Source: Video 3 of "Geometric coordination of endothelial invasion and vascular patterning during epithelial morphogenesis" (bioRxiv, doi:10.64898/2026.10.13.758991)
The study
The authors culture epididymides from mouse embryos (E15.5–E17.5) and combine live two-photon imaging, drug treatments and modelling to study how endothelial cells grow into the organ while its epithelial tubule changes shape.

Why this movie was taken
To look at the cell membranes of endothelial fronts close to the tubule in living tissue. The explant is from a Hoxb7-myr-Venus transgenic mouse; no drug treatment is mentioned. Membrane-anchored Venus labels both the epithelial tubule and endothelial membranes, so brightness alone does not tell them apart. The movie is a single greyscale panel with no structures labelled; the exact embryonic stage, and whether frames are single planes or projections, are not stated for it. Frames are about 5 min apart; the printed clock runs from 0 to 445 min. Scale bar 30 µm.

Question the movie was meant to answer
What do the endothelial membranes do over time, in shape and position, and how does this relate to the nearby tubule?

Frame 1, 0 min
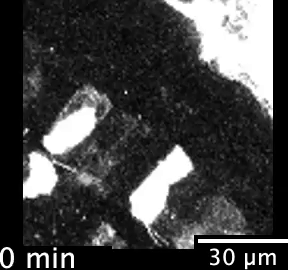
In the embryonic epididymis, a single epithelial tube derived from the Wolffian duct elongates and coils inside mesenchyme, while endothelial cells build a vessel network around it. In other tissues, sprouting vessels are led by filopodia-studded tip cells that respond to angiogenic signals (PMC4528263). The movie asks whether fronts here advance, retract or reshape, and whether they do so relative to the tubule. Membrane-anchored Venus outlines both tissues, so identity must come from shape and position.

The oblique bodies are probably tubule cells. They are about 10–12 µm wide and 22–31 µm long, and dimmer cells of similar height stand beside them, as expected of a columnar epithelium with uneven reporter brightness. Their outer, probably basal, ends face an unlabelled gap, presumably mesenchyme. A fine line crosses the inner end of one, with another bright cell beyond it; this could be apical membrane where opposite tubule walls meet. That body also carries a faint cap on its outer end, perhaps a weakly labelled neighbour.

Across roughly 28 µm of gap lies a large saturated mass with a curved border and a mottled interior. It is probably an endothelial sheet, although another tubule loop cannot be excluded from one frame. I see no obvious filopodia crossing the gap; very thin ones could be lost in noise. Direction of movement cannot be judged yet.

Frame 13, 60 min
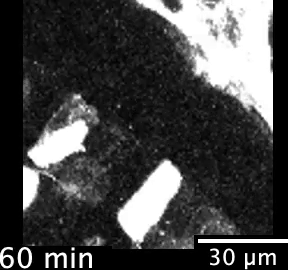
Over this first hour the probable endothelial front neither advances on the tubule nor retracts from it. The tubule cells shift about 5–6 µm, but the front's border moves a similar amount in roughly the same direction, so the gap stays at 28–29 µm. That shared displacement suggests the whole tissue is being carried along, by explant drift or by tubule growth pushing on linked mesenchyme; these frames cannot separate the two. No process leaves the front yet.

The clearer change is local and lies in the probable epithelium. The bright cell nearer the front loses the concavity along one flank: its margin becomes ragged around 20–30 min and is filled by 40 min, leaving a straighter rod without elongation. Cell shape change within the epithelial wall could do this, though rotation or saturated signal from another depth could mimic it. The other bright cell keeps its faint cap, and its small flank spur at 60 min is too new to call a protrusion. The fine line at its inner end comes and goes in brightness but holds its place, fitting a stable apical border better than a quickly turning-over filopodium.

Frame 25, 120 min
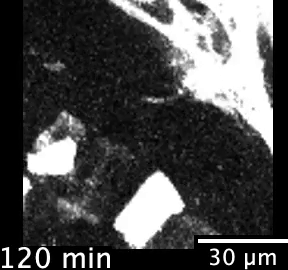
The endothelial front puts out a slender process toward the tubule, which strengthens its identity as a vessel front. A faint strand hangs from its border at 110 min; by 115 min it is replaced by one leaving nearly the same spot at a different angle, which is clearer and about 12–15 µm long by 120 min. A filopodium that swings, or is replaced within 5 minutes, fits a front probing matrix. Openings within the labelled mass fit a vascular sheet or network, though a separate endothelial cell lying over other tissue is not excluded.

The bright oblique bodies behave like columnar epithelial cells among dimmer neighbours. The nearer one grows a flank spike from about 70 min that fills into a corner, widening the end facing the front from about 12 to 16 µm; the other shortens into a block late on. Saturation and focus could exaggerate both. From about 95 min, small irregular labelled pieces also appear in the gap beyond the capped cell and shift between frames; they could be cell fragments or parts of another process crossing the plane. Front and tubule again shift together by several micrometres, so the process, not the whole border, clearly advances into the gap.

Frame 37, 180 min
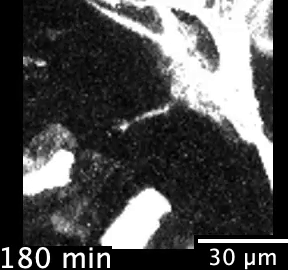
The endothelial front keeps one long process out for most of the hour, but its cell body does not follow. The process fades at 130 min, through partial retraction or loss of focus, while a second, short process of about 7 µm leaves the same base at a steeper angle for 130–135 min. The long one reaches about 18 µm by 140 min and 20–24 µm after 160 min. Between 170 and 180 min it tilts toward the tubule cells across the gap and shows a thicker tip. A process that reappears from one spot and then persists is probably held by matrix adhesion with continued actin assembly, though a trailing retraction fibre could look similar. Its tip closes several micrometres on the capped cell without touching it.

At its base the membrane sheet becomes less solidly bright, so membrane may be thinning or redistributing there. Front and tubule cells again drift together by about 5–6 µm, leaving the gap near 30 µm.

The nearer bright cell, probably epithelial, loses its widened flank from 130 min, so that broadening was transient; the other elongates obliquely but runs out of the field.

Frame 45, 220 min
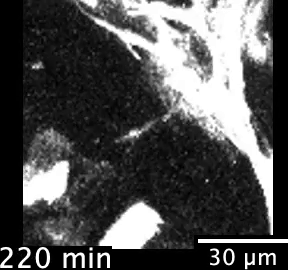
The endothelial front keeps probing from the same place, but its long process is less stable than I suggested at 180 min. After a faint extension at 185 min, it shortens to about 10 µm at 190 min, appears broken at 195 min, and re-forms at a steeper angle, about 20 µm long, by 200 min. At 205 min its bright part is only about 11 µm long but a faint tail runs on beyond it, and it again spans 20–24 µm from 210 to 220 min. Regaining about 10 µm within 10 minutes fits actin-driven filopodial turnover better than a passive retraction fibre, although a tip moving through focus could exaggerate it. The tip now points at the dim tubule cells between the bright ones. Specks at its tip come within about 4–5 µm of them, so contact is not seen but cannot be excluded for such weakly labelled membranes.

A second slender spike, about 9 µm long, separates from the front's margin after 205 min and lies nearly along it, perhaps a new filopodium or an edge uncovered as the membrane sheet thins. Around the long process's base the solid sheet becomes patchy. Behind it, labelled membrane partly fills the large opening while a small slit appears. The front is probably redistributing membrane in place, without net advance.

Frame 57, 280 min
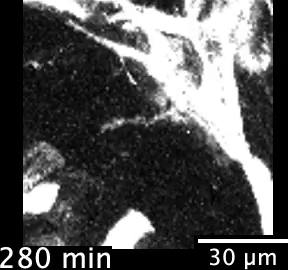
The endothelial front goes through another probing cycle and changes its aim, again without moving its cell body into the gap. Its long process shortens from about 23 to 14–15 µm by 230 min, thickens briefly and fades to roughly 12 µm at 250 min. At 255 min it is out again to about 20 µm, aimed at the dim tubule cells, and it forks at 260 min. A single bent process then reaches about 22 µm by 270 min and 23–24 µm by 280 min, now pointing less directly at the cells opposite. Forking before reorientation suggests that one branch was kept and the other withdrawn, probably by local actin assembly and adhesion, though branches leaving focus could look alike.

At 255–260 min the process ends close to a faint patch only about 3–5 µm from the dim tubule cells. The patch is already there at 230–240 min, when the process is short, so it may not belong to the process, and contact is not established.

The second spike shrinks to a stub, merges with the margin by 270 min and returns as a thin 10 µm process angled away from it, favouring a filopodium over an uncovered edge. Small holes persist at the long process's base, so the membrane there stays loosely organised. Front and tubule drift together by a few micrometres, and the front's body stays 31–33 µm from the nearer bright cell.

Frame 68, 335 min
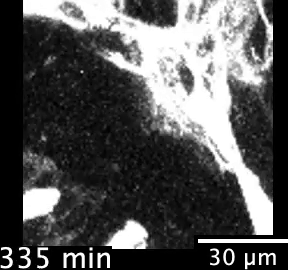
The endothelial front now withdraws its long process and is left with a broad, thin membrane margin. The process first curls its tip away from the tubule cells (290 min), then shortens to about 13 µm by 300 min with a thickened end. By 310 min it swings sharply toward them and reaches about 16 µm. At 315 min a separate speck lies beyond the tip, perhaps a distal piece in focus, still about 7–10 µm short of the epithelium. Only a stub remains at 325 min and nothing by 335 min. This collapse without visible contact suggests failed adhesion and actin disassembly, although the process may have left the focal plane. The second spike is gone by 285 min.

At the old base lies a patchy veil. Its outer edge keeps the same distance from landmarks inside the front, so the solid sheet has thinned in place rather than sent a lamellipodium forward. The gap stays near 32–33 µm.

On the front's far side, a thin process crosses a mesh opening from about 305 to 320 min while the long one still faces the tubule. The front therefore probes on both sides at once.

A narrow unlabelled slit within the front, faintly hinted at before, becomes clearest at 320–330 min. It could separate two cells or strands; a lumen cannot be established here.

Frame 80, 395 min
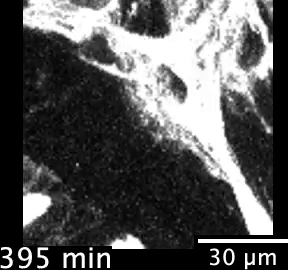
The endothelial front no longer sends a long filopodium into the gap and instead remodels the sheet behind its margin. The veil outlasts the hour and spreads along the border, where a formerly solid flank becomes patchy. Its outer edge gains nothing clear beyond the shared 3–5 µm drift, and the gap to the nearer tubule cell is still about 33 µm at 360 min.

Farther along the border, a thin strand re-extends by 355 min to meet the neighbouring sheet, and the opening behind it becomes enclosed and rounder by 395 min. Deeper in, two small openings narrow into a slit by about 375 min and nearly disappear by 395 min, while the central one persists. Membrane spreading and cell rearrangement could explain both, though a changing focal plane could too. The lengthwise slit also persists.

On the front's far side, the thin process in the mesh opening is back by 340–345 min and spans at least 12 µm by 395 min, having at times run out of the field. A labelled piece beside the strand at 340 min also moves about 9 µm along the opening by 355 min; it could be a shed fragment or part of a process crossing the plane. Membrane activity is now clearest away from the tubule.

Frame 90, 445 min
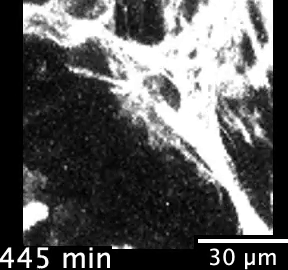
The endothelial front keeps probing on the side away from the tubule cells, where its processes now become longer and more numerous. The thin process there fades as a short, thick-tipped one emerges beside it by 405 min. This lengthens slowly until 410 min, then its tip advances about 10 µm by 420 min, reaching roughly 23 µm. Near-parallel processes join it by 430–435 min. The longest remains 22–25 µm through 440 min and measures about 17 µm at 445 min, so its shortening rests on one frame and could be a focus change. Growth near 1 µm/min fits actin-driven filopodia, perhaps aligned by matrix. These processes extend into an opening between vessel strands, so they may serve network remodelling rather than approach to the tubule.

Behind them, labelled membrane gradually narrows an oval opening from about 9 to 5 µm, while small pores appear in the formerly solid sheet. The strand closing the rounded opening has a free end by 445 min, so the closure noted at 395 min was temporary.

Front and tubule again drift together by about 3 µm. The nearer bright cell has left the field, but the capped one remains about 40 µm from the front, as at the start. Over the whole movie, membranes reshape without net advance across the gap.

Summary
In the embryonic epididymis, a coiling epithelial tubule and a growing vessel network share the surrounding mesenchyme. Myr-Venus marks membranes of both, so identities here rest on shape. The large labelled sheet is very probably an endothelial front, and the bright oblique bodies opposite are strongly labelled columnar tubule cells among dimmer neighbours. Another recording of this reporter shows the same contrast between unevenly bright columnar epithelium and mesh-like vessels with thin processes.

From about 110 min the front extends a filopodium-like process toward the tubule. It reaches 20–24 µm by 180 min, repeatedly shortens and regrows through 280 min, forking at 260 min, then disappears by 335 min. At its closest it comes within a few micrometres of dim tubule cells, with no contact resolved. Such cycling fits actin assembly and weak adhesion, which the movie does not measure. The sheet's solid margin thins into a patchy veil whose outer edge does not advance, and openings in the sheet reshape. Processes on the far side are visible from about 305 min, one reaching about 23 µm at 420 min. Front and tubule drift together by more than 30 µm in total. Their separation changes little: about 28 to 33 µm for the nearer bright cell until it leaves the field, and about 40 µm for the capped one throughout.

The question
This movie answers the question partly. Endothelial membranes clearly change shape: processes extend, retract and reorient, while the sheet behind them thins, opens and closes (120, 220, 335 and 445 min). Relative to the tubule cells, the front makes no sustained advance, and most displacement is shared. The movie therefore shows local, repeated probing from a front that holds a nearly constant distance from the tubule. It cannot show whether the tubule attracts, repels or carries the front, because no signal is reported, drift is uncorrected, saturation hides cell borders, and processes may leave focus.

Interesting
1. The front keeps its distance despite hours of probing that spans most of the gap. The intervening mesenchyme, its matrix or a short-range tubule signal might limit invasion, or the front might simply be paused. Confidence is high for the near-constant gap, low for any cause. Drift-corrected volumes with PECAM1 and epithelial markers, then local VEGF or matrix perturbation, would test it.

2. Probing toward the tubule ends by 335 min, but far-side processes are already out at 305–320 min and become prominent after 400 min. The two overlap, so this is not a clean switch of sides; much of the far side also enters the field only as the tissue drifts. Different cells might act independently. Confidence is moderate for the sequence, low for a link. Mosaic membrane labelling with an actin reporter and a wider field would distinguish these.

3. Oval openings within the sheet narrow, close or persist; the central one remains at 445 min. They could be gaps between vessel strands, lumens, or nuclei excluded by the membrane label. Confidence is high that they reshape, low about what they are. Nuclear and VE-cadherin labels with unsaturated z-stacks would decide, and injected dextran could test for lumens.

